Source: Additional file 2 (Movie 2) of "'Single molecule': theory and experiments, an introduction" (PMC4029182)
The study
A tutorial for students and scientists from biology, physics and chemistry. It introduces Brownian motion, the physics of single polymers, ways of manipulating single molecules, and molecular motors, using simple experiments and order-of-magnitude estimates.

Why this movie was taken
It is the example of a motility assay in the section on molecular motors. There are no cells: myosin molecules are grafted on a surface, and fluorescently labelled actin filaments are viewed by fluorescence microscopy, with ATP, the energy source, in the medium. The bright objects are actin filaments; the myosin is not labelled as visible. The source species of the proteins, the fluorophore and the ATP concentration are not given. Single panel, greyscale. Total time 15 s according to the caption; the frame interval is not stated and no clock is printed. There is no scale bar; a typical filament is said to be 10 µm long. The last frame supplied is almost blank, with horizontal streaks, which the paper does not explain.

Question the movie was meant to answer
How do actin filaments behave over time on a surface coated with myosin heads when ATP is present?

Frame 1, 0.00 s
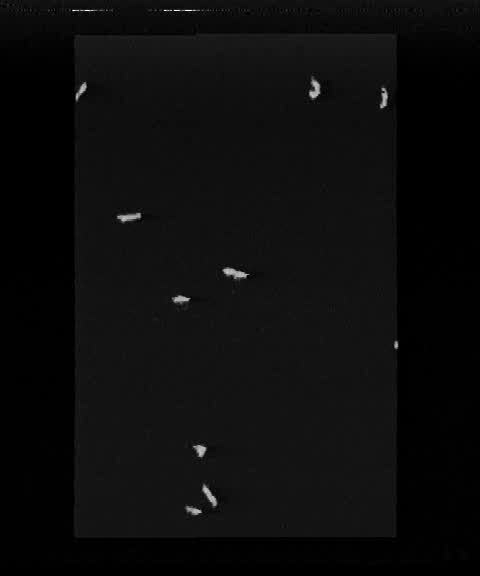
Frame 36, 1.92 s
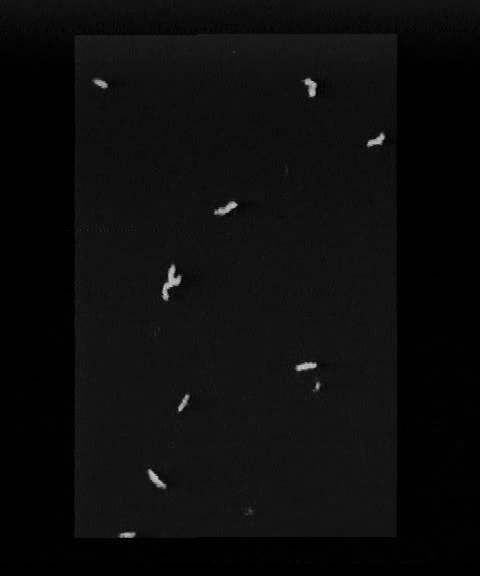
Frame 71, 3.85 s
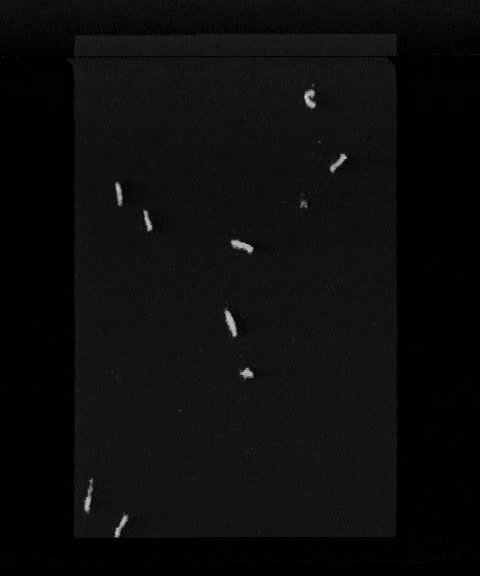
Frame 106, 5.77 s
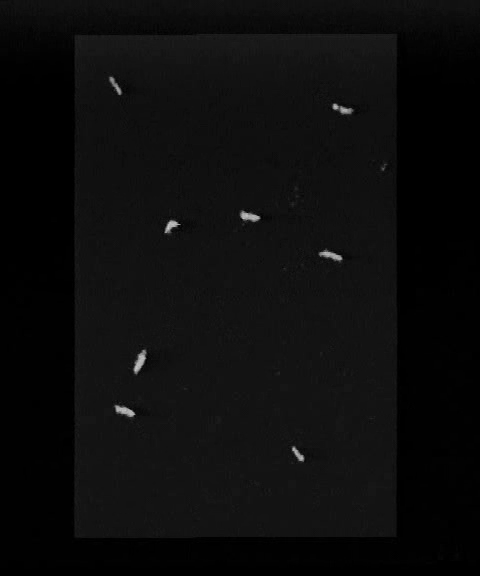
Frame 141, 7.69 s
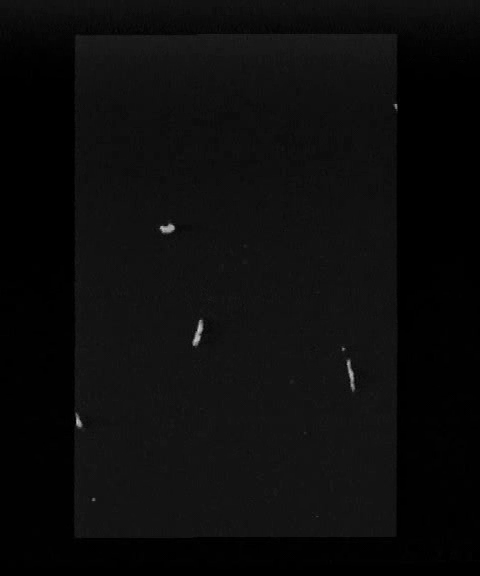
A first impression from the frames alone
A second population of small, dim actin objects wanders and flickers instead of gliding. Seen: besides the rods, several much shorter, dimmer objects appear early, including one below the curled filament, one in the right-centre and one near the right edge. The one below the curled filament stays within about one to two filament lengths from 0.38 to 3.41 s, fading almost to nothing around 1.92-2.14 s and returning, while nearby rods travel many lengths. Such objects are common in the first 3 s and rare after about 7 s. Known: muscle myosin is non-processive, so a short filament touching few heads is often unbound and can diffuse away. Inference: these are fragments near the length limit for continuous motor contact. They would act as an internal control: wandering actin on the same surface at the same time, and a visible length threshold for transport. The notes mention only the long filaments. Links between sampled frames are not certain.

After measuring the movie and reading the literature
Some small dim actin pieces glide like rods
The small dim objects among the gliding actin filaments are real, but they are not one wandering population: three of seven followed made a run along their own axis at normal filament speed, three showed no such run, one was unclear, and one full-length filament faded into a similar flickering spot.

On a myosin-coated surface with ATP, most actin filaments glide along their length. The first reader noticed smaller, dimmer objects that seemed to wander and flicker, and proposed a second population too short to be transported.

What could not be tested comes first. Motor density, true length and surface contact are unknown, and there is no comparable movie. One test also went against a tidy story: shuffling the order of steps within each track does not show that any single object switches between hovering and gliding (p 0.12 to 0.74).

The objects themselves are real. Short detections in frames 1-82 form nine runs of five frames or more, against 0.02 expected by chance. They become rare, from 86 detections in the first 30 frames to 7 in the last 36.

They do not behave as one population. Of seven short objects followed, three made a run along their own axis at 3.7-4.0 pixels per frame, beyond what random turning gives (p at most 0.004); rods move at a median of 3.2. One, at the right edge, moved directionally but with weak axial preference. Three made no significant run. The object below the curled filament does hover and fade as described until about frame 63, then runs in frames 63-71. Motion at rod speed was the first reader's own refuting condition, and three of seven meet it.

Brightness tracks motion only weakly: dim objects keep their direction less well (Spearman 0.21, p=0.02, from pooled and non-independent frames).

Brightness is also a poor guide to length. The filament marked by an arrow in Figure 4 glides for about 60 frames, then its visible front stops while its rear catches up, leaving a small spot with about a sixth of the signal, then a flickering cloud. This was clear in one of 25 rod-class segments. That its front lifted off the surface is inference.

The best account, at about 70%, is transient contact: heads of a non-processive motor catch, move and lose filaments. That short ones are lost more readily is plausible but untested here. A sharp length threshold is not supported, and the objects are not a motor-independent control.

The paper's passages describe only directed motion; its superposition image contains the same smudges, unlabelled. Figure and text speeds suggest that the 15 s clock runs about tenfold fast. PMC4995457 already reports short runs, diffusion away and Brownian motion when heads are few. The finding is ordinary.

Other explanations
1. Short fragments near a length limit for continuous contact (15% as a sharp limit; a graded version merges with the main explanation). For: 3 of 7 short objects show no significant run. Against: 3 of 7 run at rod speed.
2. End-tethered longer filaments with only the held part visible: shown for none directly, best reading for rod 2 (1 of 25 segments), possible for D's early blob and cloud, about 20% for A. Against it for C and D-late: they stay short while gliding, when a long filament would lie flat.
3. Fixed or freely wandering objects unrelated to motors (10%). For: step-order shuffling does not separate hover from run (p=0.12-0.74), and three tracks fit random turning. Against: axial steps at rod speed in A, C and D-late.
4. Noise or video artefact (<2%). Against: frame-shuffle null.
5. Blinking, bleaching or focus drift (<5%). Against: neighbouring rods stay bright while A fades; median rod peak falls only from 176 to 161-163.

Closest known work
NEAREST, OPENED: PMC4995457 (passages): with skeletal HMM, below a minimum number of heads per filament the filament diffused away and processive sliding was lost; at very low HMM density most filaments had short runs, diffused from the surface or showed Brownian motion along their axis, while the few that slid kept near-normal speed. Same: brief contact, normal speed when gliding, loss from the surface. Differs: density is varied and measured there; here it is unknown. Left as new: only the single example of a full-length rod becoming a dim spot, as an analysis caution.
PMC5524339 (passages): intermittent motion with a strong-binding mutant myosin, and filaments dissociating or diffusing away; the cause there is the mutant.
PMC3413815 (passages): review; non-processive, low-duty myosin II needs high motor density.
PMC12617405 (abstract opening only, a check, not opened): frequent detachment of arginylated actin.
PMC6445948 (opened, no match for the terms searched).

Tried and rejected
Splitting by motion exponent does not divide objects by length: glider C is 1.59 and A 1.41, while circling, held or slow rods give 1.5-1.8. Thresholded intensity as a length proxy fails, falling about 83% in rod 2. My first draft called B a wanderer; the run test withdrew that. My first draft said objects switch state; step-order shuffling did not establish it (p=0.12-0.74), so it is now only described. A permanent motor-free patch stopping rod 2 is doubtful, since another rod crosses nearby in frames 83-98. Bead movie not a usable control. The Spudich and Warshaw originals were not read.

